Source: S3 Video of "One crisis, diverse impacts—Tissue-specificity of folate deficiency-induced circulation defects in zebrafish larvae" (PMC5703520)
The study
The authors use a transgenic zebrafish line, Tg(hsp:EGFP-γGH), in which heat shock induces a folate-hydrolysing enzyme fused to EGFP, lowering folate inside cells. They examine blood formation, heart development and function, and vessels, and test rescue compounds.

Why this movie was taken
It is the control recording for heart pumping, to be compared with a matching movie of a folate-deficient larva. It shows one control larva at 3 days post fertilization, mounted in 3% methyl cellulose, in lateral view with anterior to the right. Controls are described as heat-shocked (9 and 24 hours post fertilization, 38–39°C, 1 h each) transgenic animals without fluorescence. Single panel, transmitted light, no fluorescent marker. The methods give a stereomicroscope with a digital SLR camera at 60 frames/s; about half the frames in this file appear to be duplicates, so its real frame interval is uncertain. No clock or scale bar is visible in the frames supplied.

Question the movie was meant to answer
What do the shape, size and beating of the heart look like in a control larva at this stage?

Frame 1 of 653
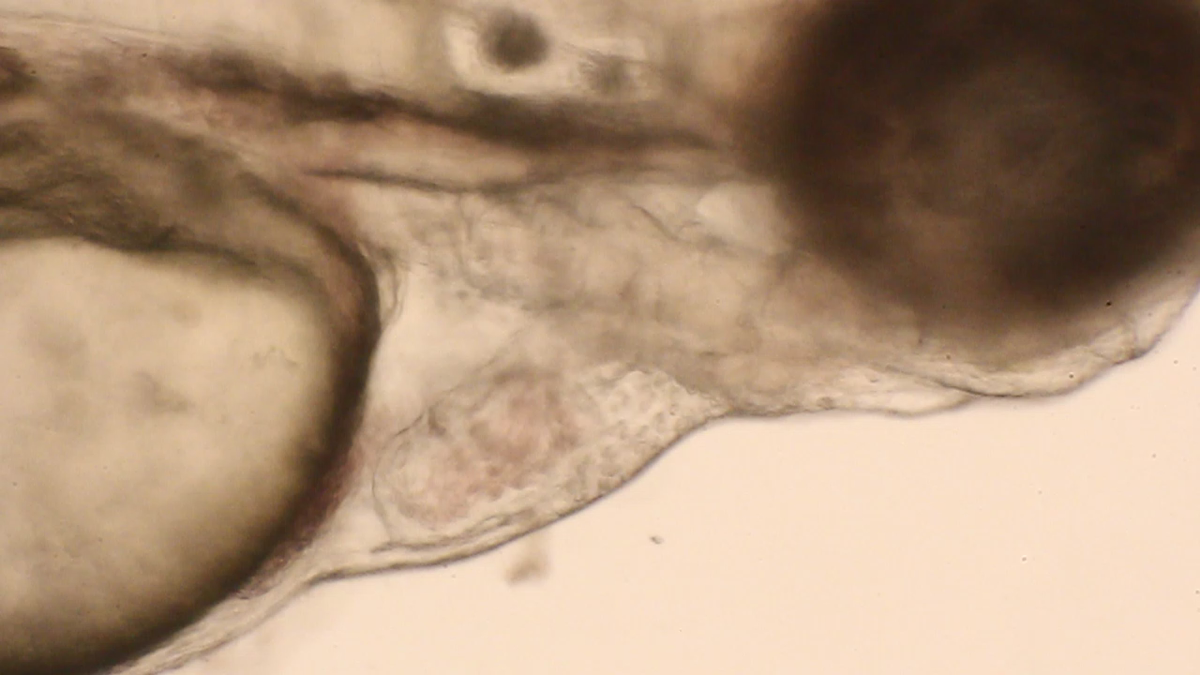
This is the two-chambered heart of a 3-day zebrafish larva, lying in the pericardial cavity between the yolk and the lower head. Venous blood returning over the yolk enters the sinus venosus and atrium, passes through the atrioventricular canal into the thicker-walled ventricle, and leaves through the outflow tract toward the gill arches and aorta. In zebrafish generally, contraction starts at the venous inlet, where Isl1-positive pacemaker cells form a ring (PMC3473062), and activation is delayed at the canal so that the atrium empties before the ventricle contracts. The movie provides the control shape and rhythm against which a folate-deficient heart will be judged, since low folate could affect the supply of blood cells as well as the building of the heart.

Here a rounded compartment holding many haemoglobin-filled red cells runs from near the yolk toward the head. It is probably the ventricle caught close to full, with a clear rim inside its outline; the atrium is not yet distinguishable and probably lies above and behind it. The pebbled patch toward the head lies outside the blood-filled outline and is probably skin over the pericardial cavity. Blood also tints the front of the yolk, probably in the common cardinal vein. The pericardial wall follows the heart closely below, with a modest clear space beside the yolk and no ballooning that would suggest oedema. One frame cannot establish rate, rhythm or phase of the beat.

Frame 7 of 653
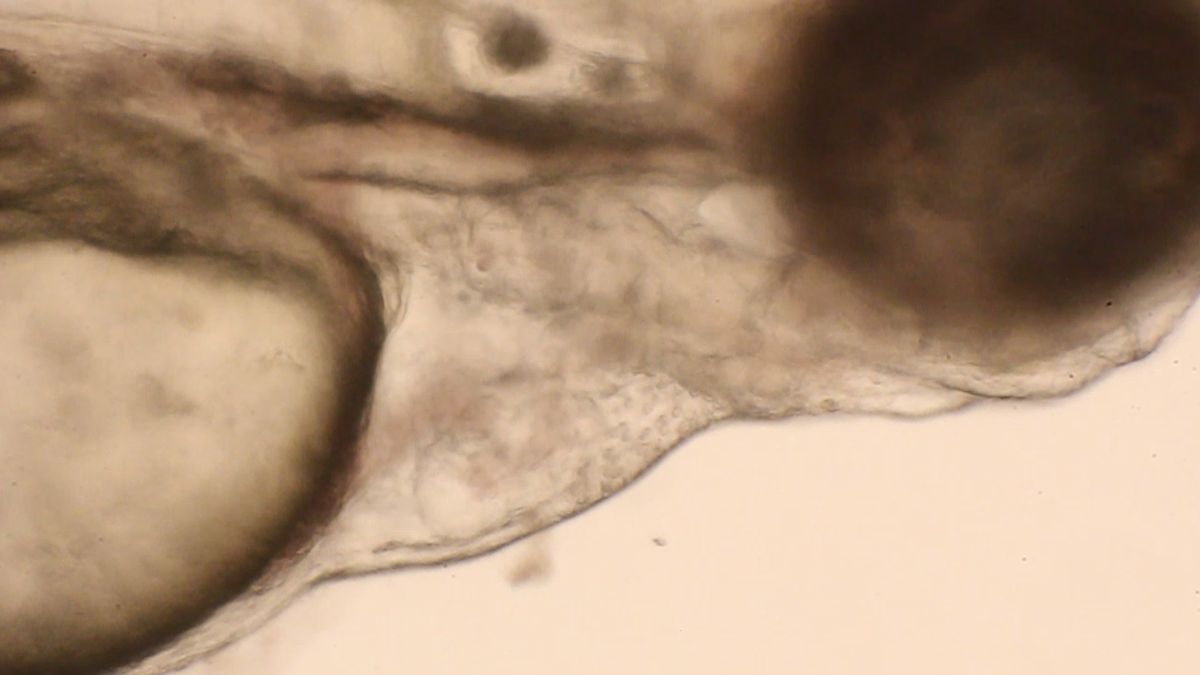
The ventricle is in systole, ejecting blood while the atrium refills behind it. Its rounded, yolk-facing end draws in toward the head over successive frames, completing roughly three quarters of its shortening, and the red-cell tint in its lumen thins. Over the same frames, a diffuse blood tint spreads from the yolk surface into the space just above and behind the ventricle, where the atrium lies. This reciprocal change fits blood leaving one chamber as venous return fills the other, and argues against the whole heart simply shifting. A faint tint also strengthens above the front of the ventricle, possibly blood entering the outflow tract.

The emptying supports reading the blood-filled, rounded compartment as the ventricle. The shortening probably reflects calcium-triggered contraction of the ventricular myocytes, while the relaxed atrium accepts blood. The pericardial wall barely moves. Less than a full beat has been seen, so rate and regularity remain unknown.

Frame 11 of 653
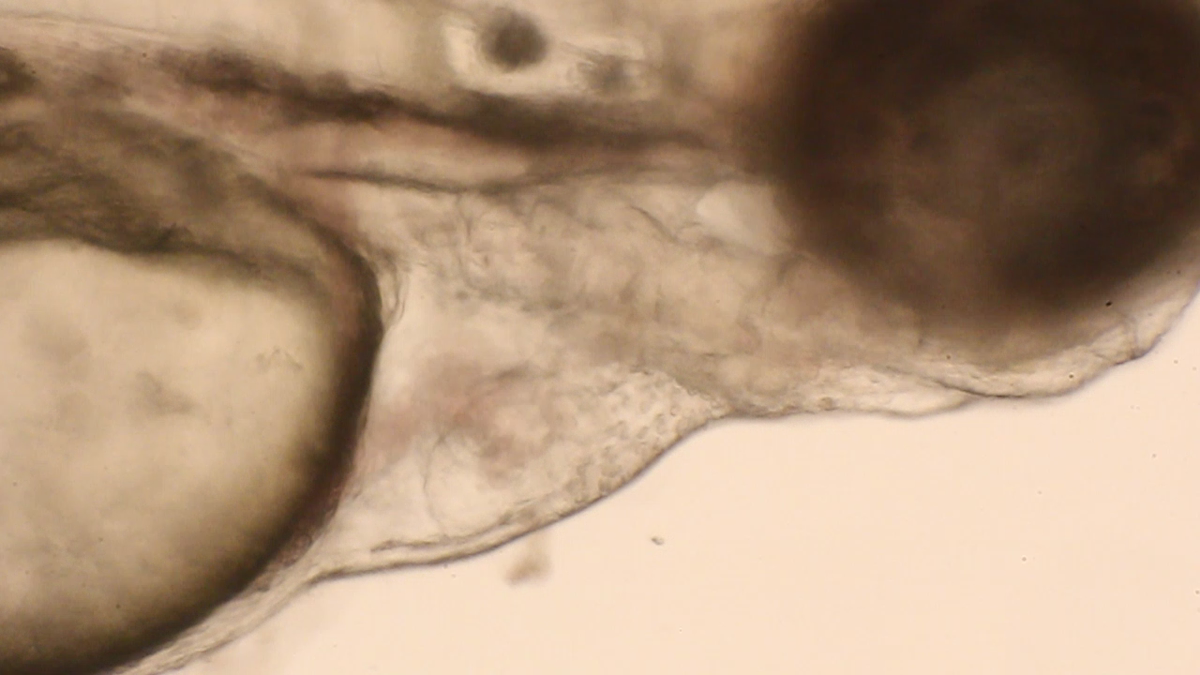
The ventricle is reaching the end of systole while the atrium continues to fill. The ventricle's rounded, yolk-facing wall moves only slightly farther toward the head, much less than during the earlier ejection, so shortening is nearly finished. The lower, yolk-facing part of the ventricle is now almost clear, with a patch of red-cell tint remaining deeper in. That patch could be residual blood in the ventricle, or atrial blood seen through it, because the chambers overlap.

Behind and above the ventricle, the blood tint gathers into a more distinct band running from the yolk surface toward the ventricle's upper side. This is probably venous blood passing through the sinus venosus into the relaxed atrium, with the atrioventricular canal still closed. The next atrial contraction should push this blood into the ventricle, but no ventricular refilling has begun. The pericardial wall stays still, consistent with the atrium gaining volume as the ventricle loses it.

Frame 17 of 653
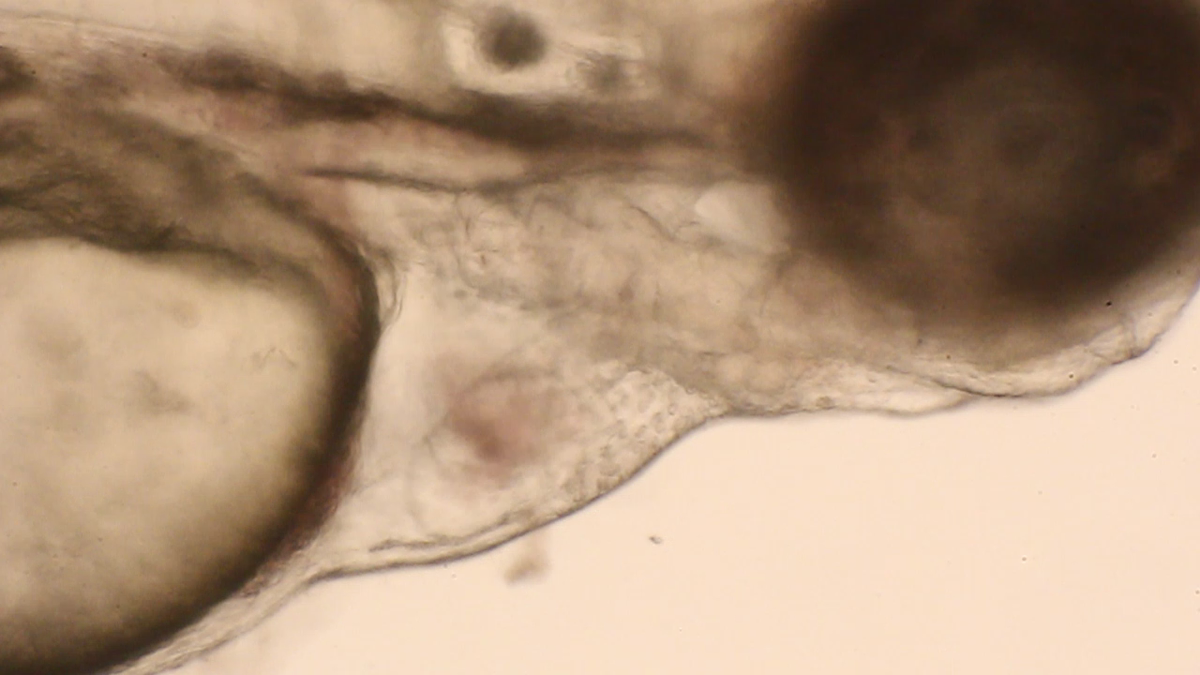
The atrium is now contracting and the ventricle has begun to refill, so the heart has passed from ventricular systole into diastole. Filling begins quietly: while the ventricular wall is still almost at rest, a cluster of sharply resolved red cells gathers in the inner part of the small ventricle. These may be the first cells through the opening canal, or residual cells regathering as the muscle relaxes. The band of atrial blood then withdraws from the yolk side first and crowds toward the ventricle, leaving a clear space beside the yolk. A dense patch of red cells appears within the ventricle's outline, fairly abruptly near the end of the interval, while its rounded wall eases back toward the yolk. This order fits atrial contraction sweeping from the venous inlet to the atrioventricular canal, as expected if pacemaker cells at the inlet fire first, though the electrical wave itself cannot be seen.

The relaxing ventricle probably receives this blood through the open canal. Blood still occupies only its inner part; the pale margin may be wall or lumen not yet filled. Filling is therefore incomplete, and with one cycle still unfinished, rhythm cannot be judged. The pericardial wall remains still.

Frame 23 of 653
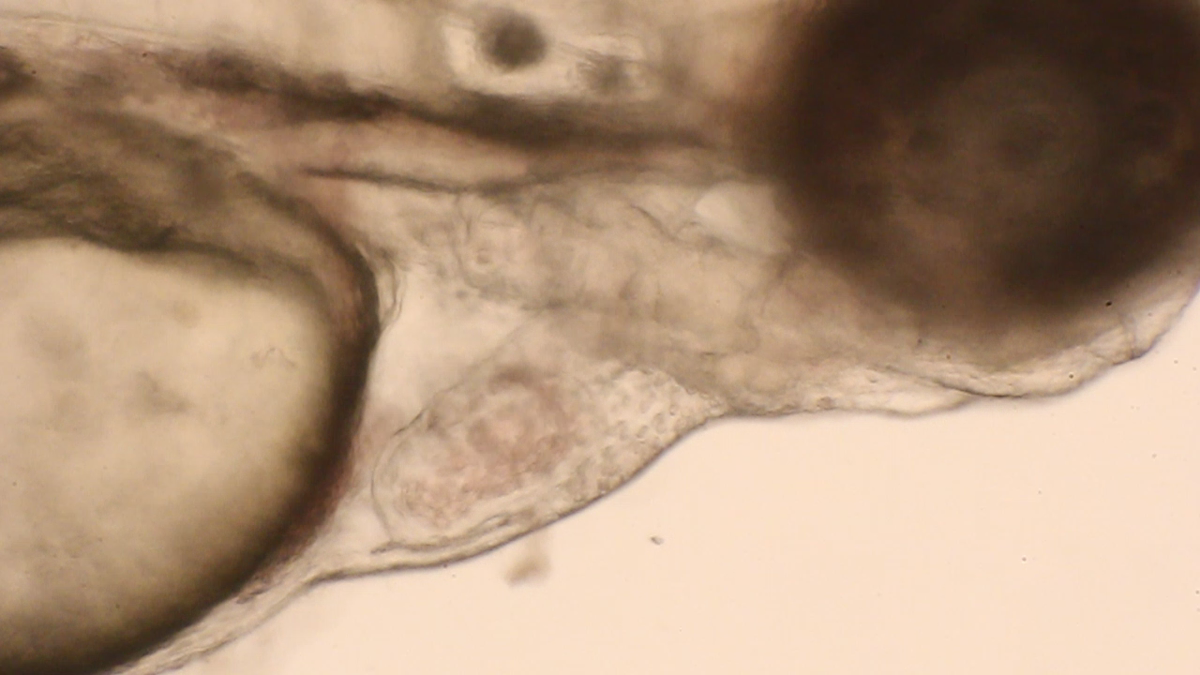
The atrium has filled the ventricle, which now sits at or near end-diastole. Its rounded wall swings out toward the yolk quickly at first, then barely moves, as expected of relaxed myocardium stretched by a bolus of blood pushed in by the atrium. Red cells spread from the inner part of the chamber into its yolk-facing end and now look granular rather than smeared, probably because inflow has slowed. They come closer to the outline, so part of the pale margin in my last note was probably unfilled lumen, although a relaxing wall also thins as it is stretched. The remaining clear rim is probably ventricular wall.

By the end, a faint blood tint reappears between the yolk and the ventricle, suggesting that the atrium is relaxing and accepting venous return while the ventricle is still full. Ejection has not clearly begun. The ventricle is back near its opening state, so roughly one cycle has passed, but a rate needs the true frame interval and regularity needs more beats.

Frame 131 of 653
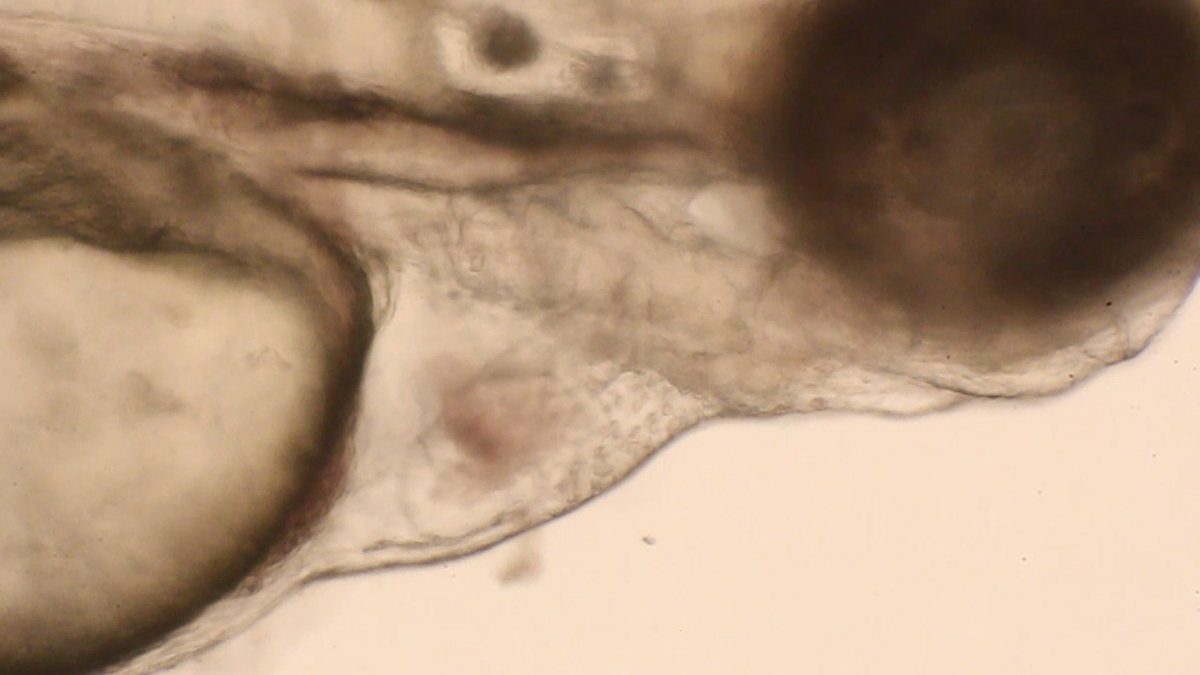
The heart keeps up the same paired pumping after several more beats, and the ventricle is now in early diastole as the atrium empties into it. The latest cycle repeats the earlier order: the ventricle fills, turns over with hardly any pause, and shortens while blood streams from the yolk surface into the atrium. It then stays small for about a quarter of the cycle before atrial blood clears from the venous side and packs densely inside it. The held phase is therefore end-systole, not full filling, so the ventricle waits for the atrium. In other zebrafish larvae too, ventricular filling depends largely on atrial contraction (PMC8771564).

During ejection a faint tint again brightens above the front of the ventricle and then fades, which supports reading it as blood in the outflow tract. Ventricular states match about 22 frames apart, close to the first cycle, so pacemaking and conduction through the canal appear steady at one ventricular beat per atrial beat. Beats per minute remain unknown.

The ventricle fills and empties to a similar extent, with no obvious backflow, and the pericardium has not swollen. The clear zone at end-systole may include contracted, thickened wall as well as cell-free lumen. The pebbled patch toward the head does not shorten with the beat, as expected of surface cells over the pericardium, possibly hatching-gland cells, which mature there by 2 days (PMC5412296).

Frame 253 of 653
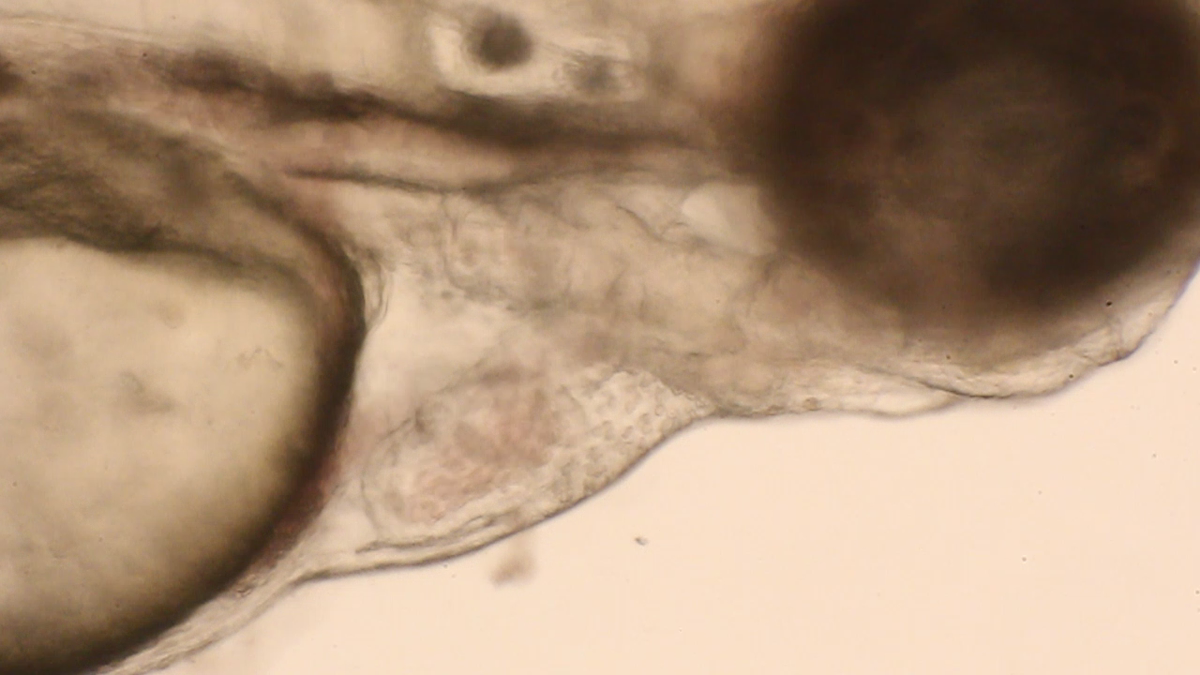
The heart is still pumping with the same rhythm and filling, and the ventricle is now in early systole. Its yolk-facing wall is drawing in while blood re-enters the atrium beside the yolk. Matching ventricular states recur about 22 to 23 frames apart, and this spacing fits the intervals back to the earlier notes, which suggests steady pacemaking. If the file runs at 60 frames/s, that is roughly 160 beats per minute, a typical larval rate, but the uncertain timing makes this provisional.

The phases differ in speed. The atrium fills gradually through ventricular ejection and the pause after it, then empties within a few frames, and the ventricle expands almost as fast. The shortening ventricle probably helps atrial filling by freeing space in the pericardial cavity.

At end-diastole red cells pack the ventricle inside a thin clear rim, and ejection clears them from its yolk-facing end. Preserved filling and an unswollen pericardium give no sign of failing output.

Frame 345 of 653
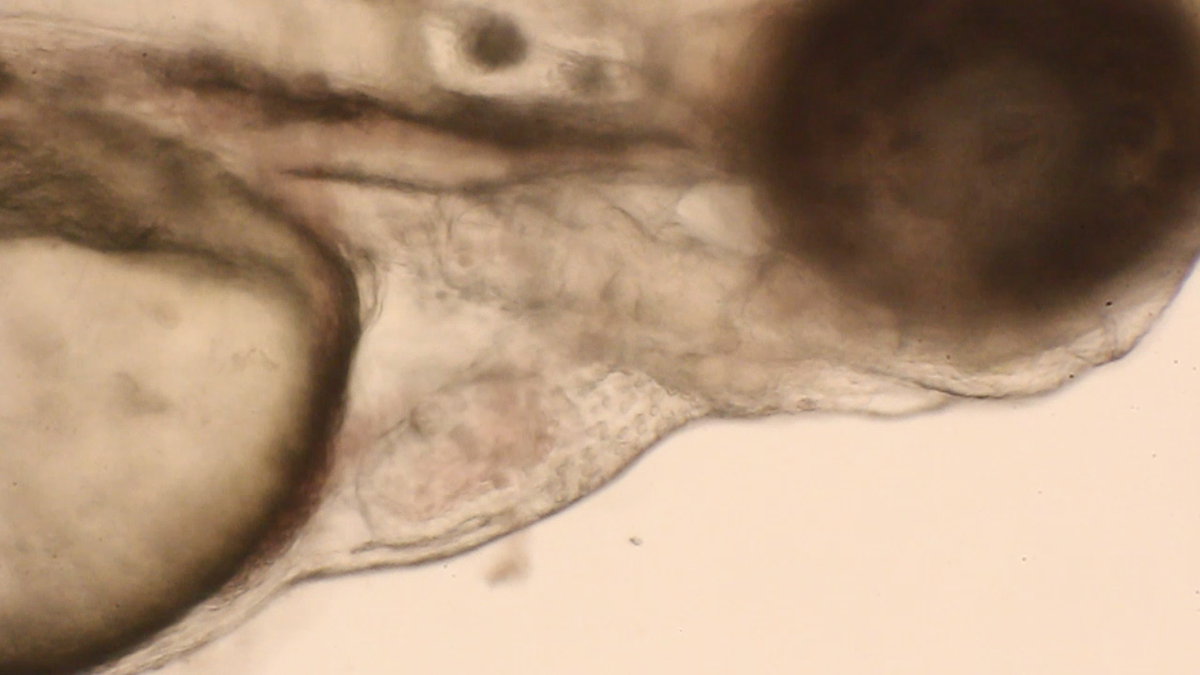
The heart has completed about four more beats with no visible change in rhythm or filling, and the ventricle is again in early systole. Near-matching states 22 frames apart within the latest beat, and 92 frames apart across the interval, fit the earlier spacing, so pacemaking and one-to-one conduction still look steady.

The latest beat adds detail about filling. As the atrium empties, red cells first crowd into a dense central bolus. The ventricular wall then swings out toward the yolk and the front of red cells follows it at once, moving faster than the wall, so the clear zone between them narrows to about half rather than widening. The wall is therefore not outrunning the blood. The zone probably combines contracted wall that thins as it relaxes with lumen that cells have not yet entered.

On the ventricle's upper, yolk-facing edge the outline is smooth when the chamber is full, but a darker line lies just inside it. As ejection starts this line darkens and the edge puckers over it. It lies near where atrial blood approaches, so it may belong to the atrioventricular canal and its cushions, though a simple wall fold is possible. No valve leaflets are identified, no obvious backflow appears, and the pericardium remains unswollen.

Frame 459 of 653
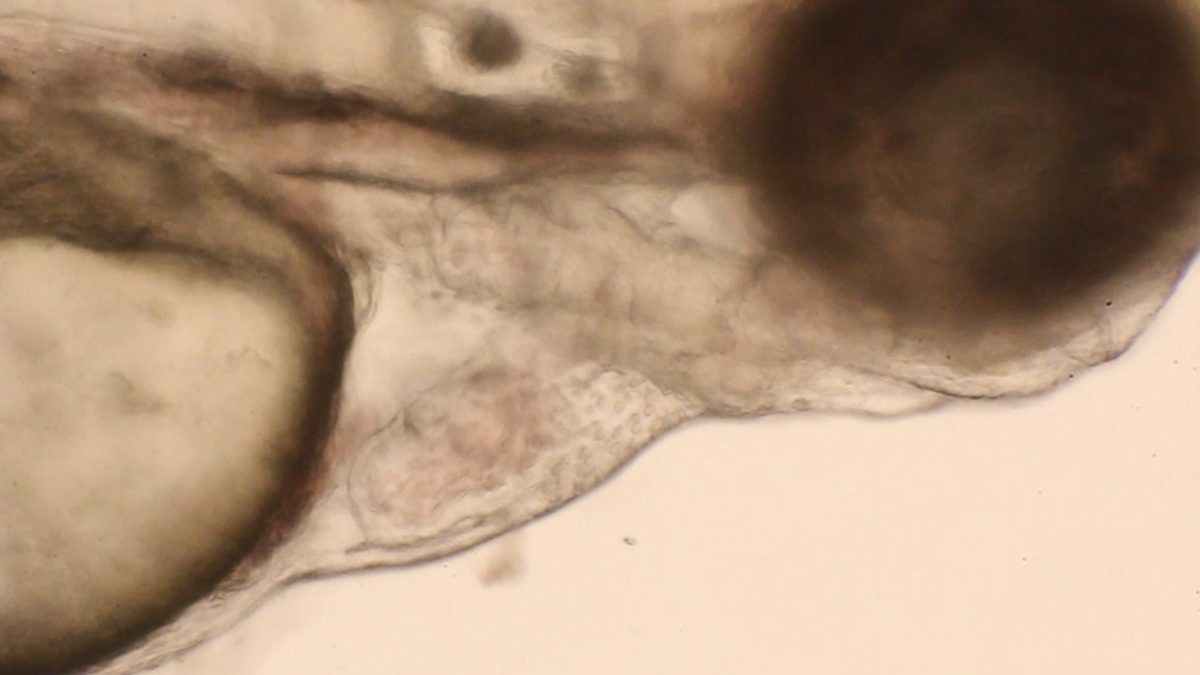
The heart has completed about five more beats without a visible change in pumping, and the ventricle is now at the end of diastole or just starting systole. A matching state 114 frames earlier and another near-match 22 frames earlier give a period of about 23 frames, so pacemaking and one-to-one conduction still look steady.

The latest beat bears on the pucker in the ventricle's upper edge. It is sharpest while the ventricle shortens, with the atrial blood band passing just above it, then shrinks to a small point at the corner of the outline as the ventricle becomes smallest. When the atrium empties, a line reappears there and runs inward from the edge, and the dense bolus of red cells enters close beside it, leaving a narrow clear strip between. This supports a site at the atrioventricular junction. A line reaching inside the chamber suggests an internal fold, such as a cushion or early leaflet, rather than only the constricting canal I proposed.

Venous blood is already returning beside the yolk as the ventricle finishes filling, so atrial relaxation probably precedes ejection. Filling remains full and the pericardium unswollen.

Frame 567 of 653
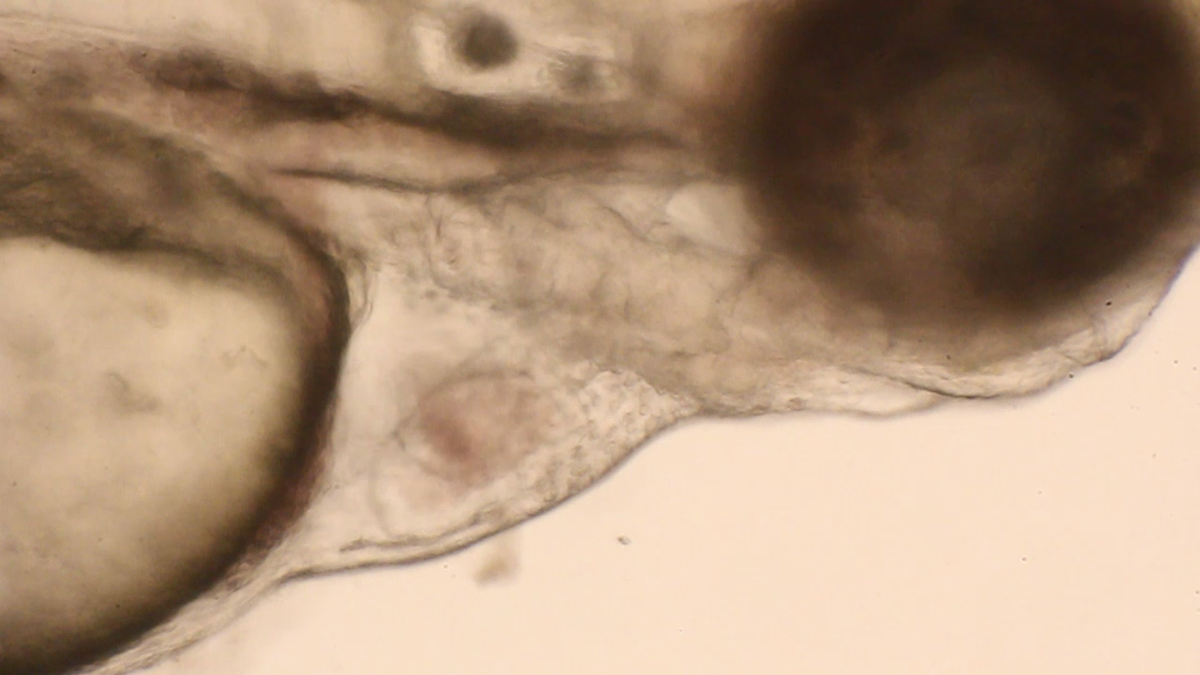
The heart has completed almost five more beats without a lasting change, and the ventricle is again in early diastole, with a dense bolus of red cells inside it and its yolk-facing end still clear. It is slightly less filled than 22 frames earlier, and the full state of the previous note recurs about 90 to 92 frames later. Both fit a period just under 23 frames, so pacemaking and one-to-one conduction still look steady.

This beat helps with the patch of blood I left open at end-systole. While the ventricle stays small, the patch joins the atrial band and darkens before and as the venous side clears. Its diffuse upper part is probably atrial blood seen behind the ventricle. Its lower tip, however, resolves into sharp red cells in the same focus as the ventricular wall, so some cells probably already lie inside the ventricle, either residual or newly entered. Only then does the ventricle swell.

The pucker sharpens during ejection, and a dark mark remains just inside the smooth outline near full filling. A lasting fold at the atrioventricular junction therefore remains the likelier reading. The pericardium remains unswollen.

